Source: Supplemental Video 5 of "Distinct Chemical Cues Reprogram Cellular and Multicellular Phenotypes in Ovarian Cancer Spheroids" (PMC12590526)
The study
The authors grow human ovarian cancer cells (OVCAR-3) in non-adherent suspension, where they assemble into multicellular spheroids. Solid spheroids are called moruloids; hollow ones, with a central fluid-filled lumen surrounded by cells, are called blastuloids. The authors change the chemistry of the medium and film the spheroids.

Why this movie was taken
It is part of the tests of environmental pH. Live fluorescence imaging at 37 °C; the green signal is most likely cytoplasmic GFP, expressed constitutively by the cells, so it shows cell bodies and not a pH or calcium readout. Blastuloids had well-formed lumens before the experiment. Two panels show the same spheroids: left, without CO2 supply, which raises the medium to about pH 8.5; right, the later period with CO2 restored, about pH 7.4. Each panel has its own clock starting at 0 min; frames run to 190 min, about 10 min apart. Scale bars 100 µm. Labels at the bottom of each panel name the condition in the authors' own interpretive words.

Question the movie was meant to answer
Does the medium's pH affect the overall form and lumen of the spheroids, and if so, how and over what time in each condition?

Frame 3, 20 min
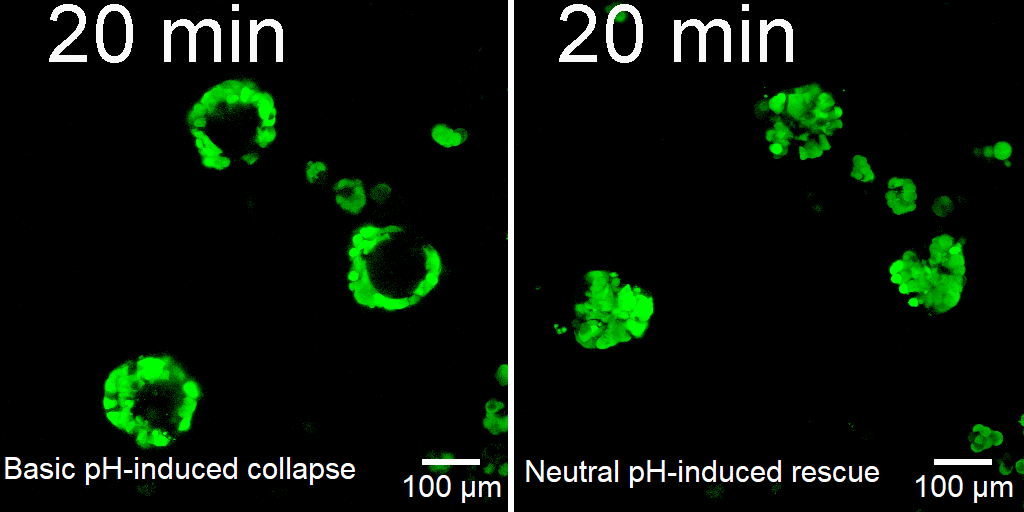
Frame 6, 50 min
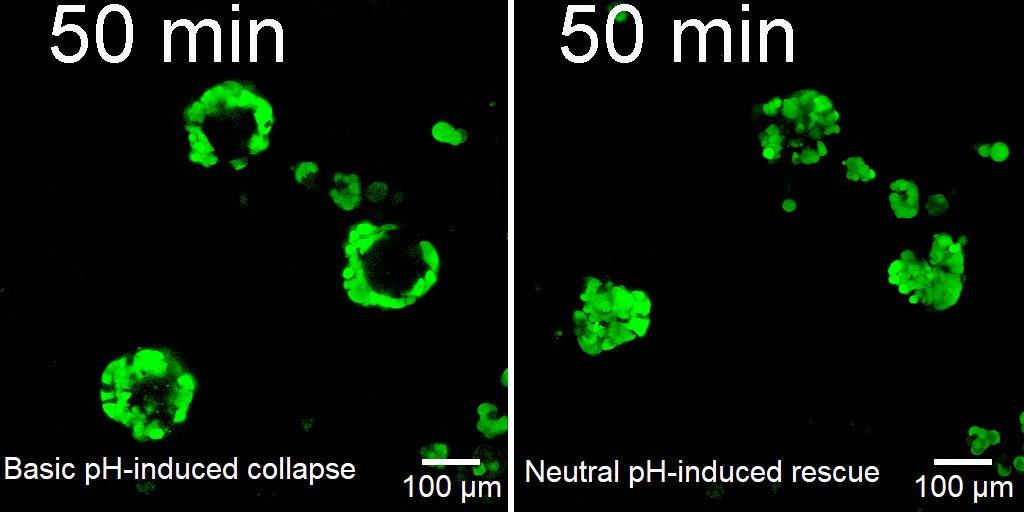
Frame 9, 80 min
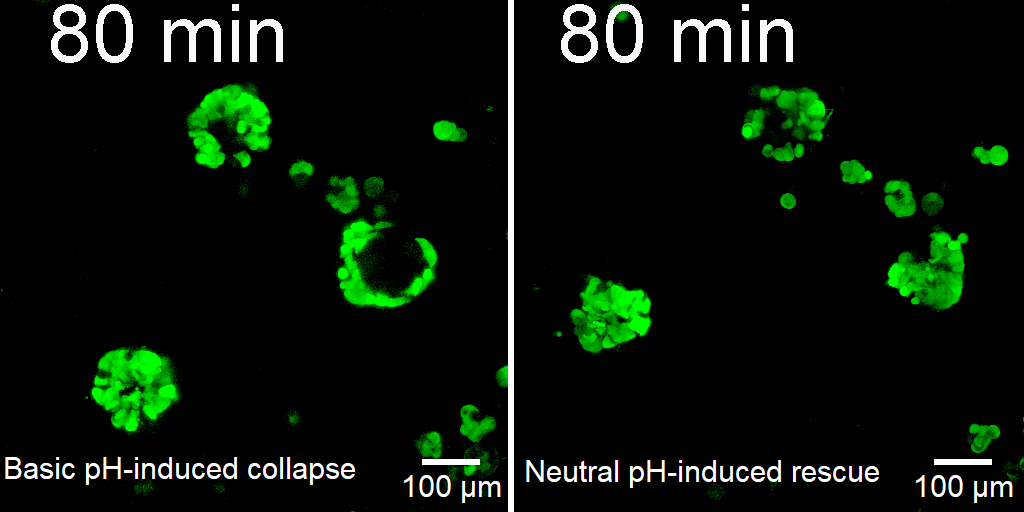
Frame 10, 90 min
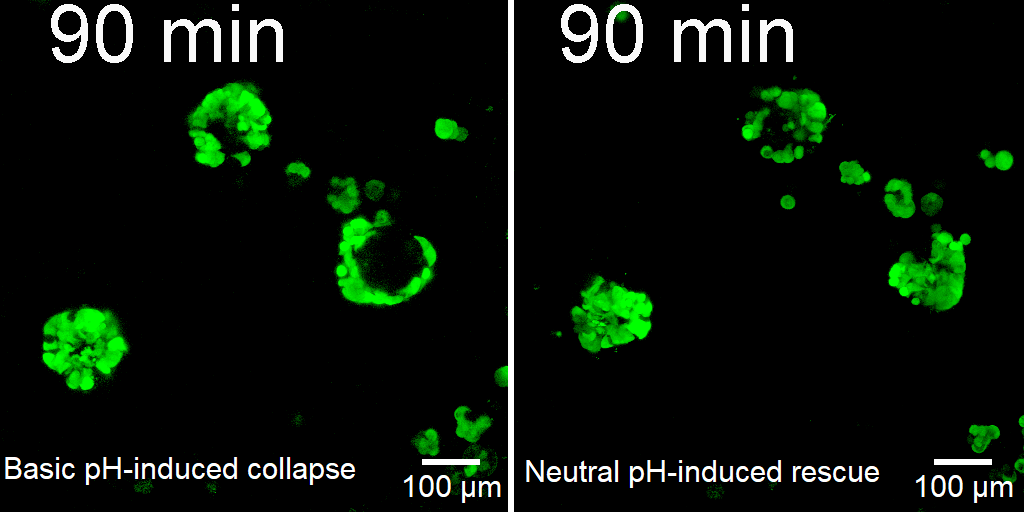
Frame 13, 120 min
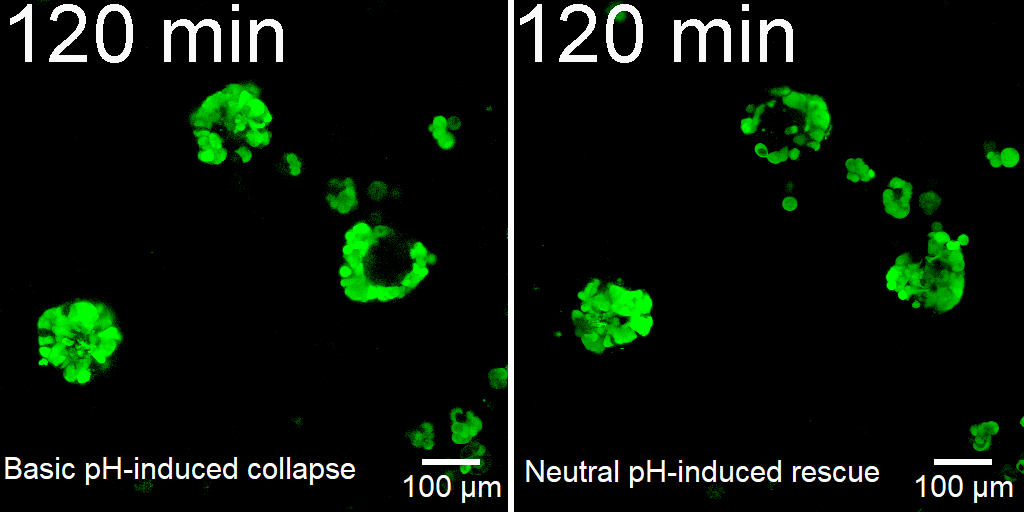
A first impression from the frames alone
The uppermost centre may clear by cell loss or dimming instead of lumen recovery. Seen: the uppermost cluster goes from a packed group of cells to a sparse, dimmer ring with small bodies in its centre, while its outer size stays similar and its rim stays broken. Much less fluorescent material seems to occupy the section than at the start, and the rim does not obviously become thick enough to account for all the central cells. Inference: central cells may have left the focal plane, died, lost GFP or been shed, which would hollow the section by cavitation without rebuilding a sealed fluid compartment. This would cut the clear recoveries from two to one.

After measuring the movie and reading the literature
Top spheroid mostly reopens; minor cell loss possible
After normal pH returns, the uppermost cancer-cell ball hollows out with about a quarter less green in the imaged slice, and most of its central material appears to move outward toward the wall, although a single slice cannot exclude that some cells were lost or moved out of view.

A collapsed blastuloid returned to normal pH should reopen its cavity. The first reader suspected that the uppermost one merely lost its central cells. One optical section cannot count cells, detect death or show that a wall is sealed, so the question can be narrowed but not closed.

The visible change is real. During 190 min of restored CO2, green section area falls 26% and integrated green 27%, while the outline grows 5%. The centre empties, the rim is discontinuous and small bodies remain. The cells do not dim: mask, rim and neighbouring cluster hold their brightness.

A fall in section area need not mean cell loss, since a fixed tissue volume spread into a shell puts less of itself in a middle slice. Volume conservation predicts 21-37% here, which includes the observed value. The same model failed for the middle spheroid and for this spheroid's own collapse, so it shows only that conservation is possible.

Movement is the better test. Kymographs show tissue drawing apart around the cavity. Inner flow is outward in 14 of 19 steps by two algorithms, and inward on average in 3 of 3 collapsing spheroids. Of 1074 central pixels followed, 71-74% end on green while their mean radius nearly doubles. Little green lies just outside the outline. The main event is therefore most likely reopening by outward movement; fluid entry as its driver is inferred.

Some measurements point the other way. The remaining 26-29% of tracked pixels end off green, more than in the other rescue spheroids. Compared with its own state before collapse, the top spheroid ends 30% short in tissue index, the middle one 10%. Minor loss of cells is not excluded. Yet a nearby cluster shrinks about 15%, suggesting focal change, and one naturally re-expanding lobe in Video 1 also ends about 27% below its earlier open area without pH stress.

The broken rim is weak evidence: gaps were there when this spheroid was open, and Video 6 shows a smooth brightfield wall with patchy GFP.

The paper plots lumen diameters of three spheroids, two reopening to about 78 and 63 µm and one failing, and draws the recovery schematically. Viability and fluid-exchange data exist, but not for this rescue. Earlier OVCAR3 work argues for an apoptosis-independent lumen; pancreatic organoids use both routes.

Conclusion: observation partly right; cell loss or dimming as the main cause is not supported. Two of three spheroids visibly reopen; whether either is sealed, or lost some cells, is untested.

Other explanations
1. Central cells die or are shed, as the main cause: about 8%. For: off-green fraction, round-trip deficit, bodies in the cavity, slight debris. Against: outward motion of most central material, little ejected green, and bodies also in a Video 1 lumen without pH stress. A minor loss is not excluded (see novel case).
2. Focal shift, rotation or cells leaving the plane, as the main cause: about 21%. For: one section; a round body appears and fades; nearby cluster shrinks from 976 to 831 px, about 15%; middle spheroid index changes +20% with no plausible gain of tissue. Against: outline stays the same or grows and hollowing is gradual.
3. GFP loss or bleaching: about 3%. Mask, rim and neighbour brightness steady.

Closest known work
PMC12590526 (source, opened): same movie; lumen recovery plotted; no mass balance or death test during rescue.
PMC8358442 (opened, passages; nearest earlier paper): OVCAR3 blastuloids with fluctuating lumens, lumen change on collagenase treatment and its removal, and a kinetic argument for an apoptosis-independent mechanism. Same cells; stimulus is matrix, not pH.
PMC11269295 (opened, passages): pancreatic cancer organoids form lumens both by fluid intake and by central-cell apoptosis. Same two alternatives; other tissue, de novo lumens.
PMC11949850 (search abstract only, not opened further): blastuloid mechanics.
Left as new: only an unproven deficit of in-slice tissue in one spheroid after a pH cycle.

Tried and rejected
Largest inscribed dark circle as lumen diameter: 14 to 31 px in the top spheroid, but small bodies cut it short and it misses the middle spheroid's opening. Automatic scale-bar reading failed; results are in pixels. The shell model as proof of conservation: rejected, 1 of 3 cases fits. Thresholds 80 and 110 fragment the outline. Central-pixel tracking was impossible in two collapsing spheroids, whose centres start empty; the bottom one could be followed only in frames 10-20. A search on extracellular pH and lumen collapse found no closer case.

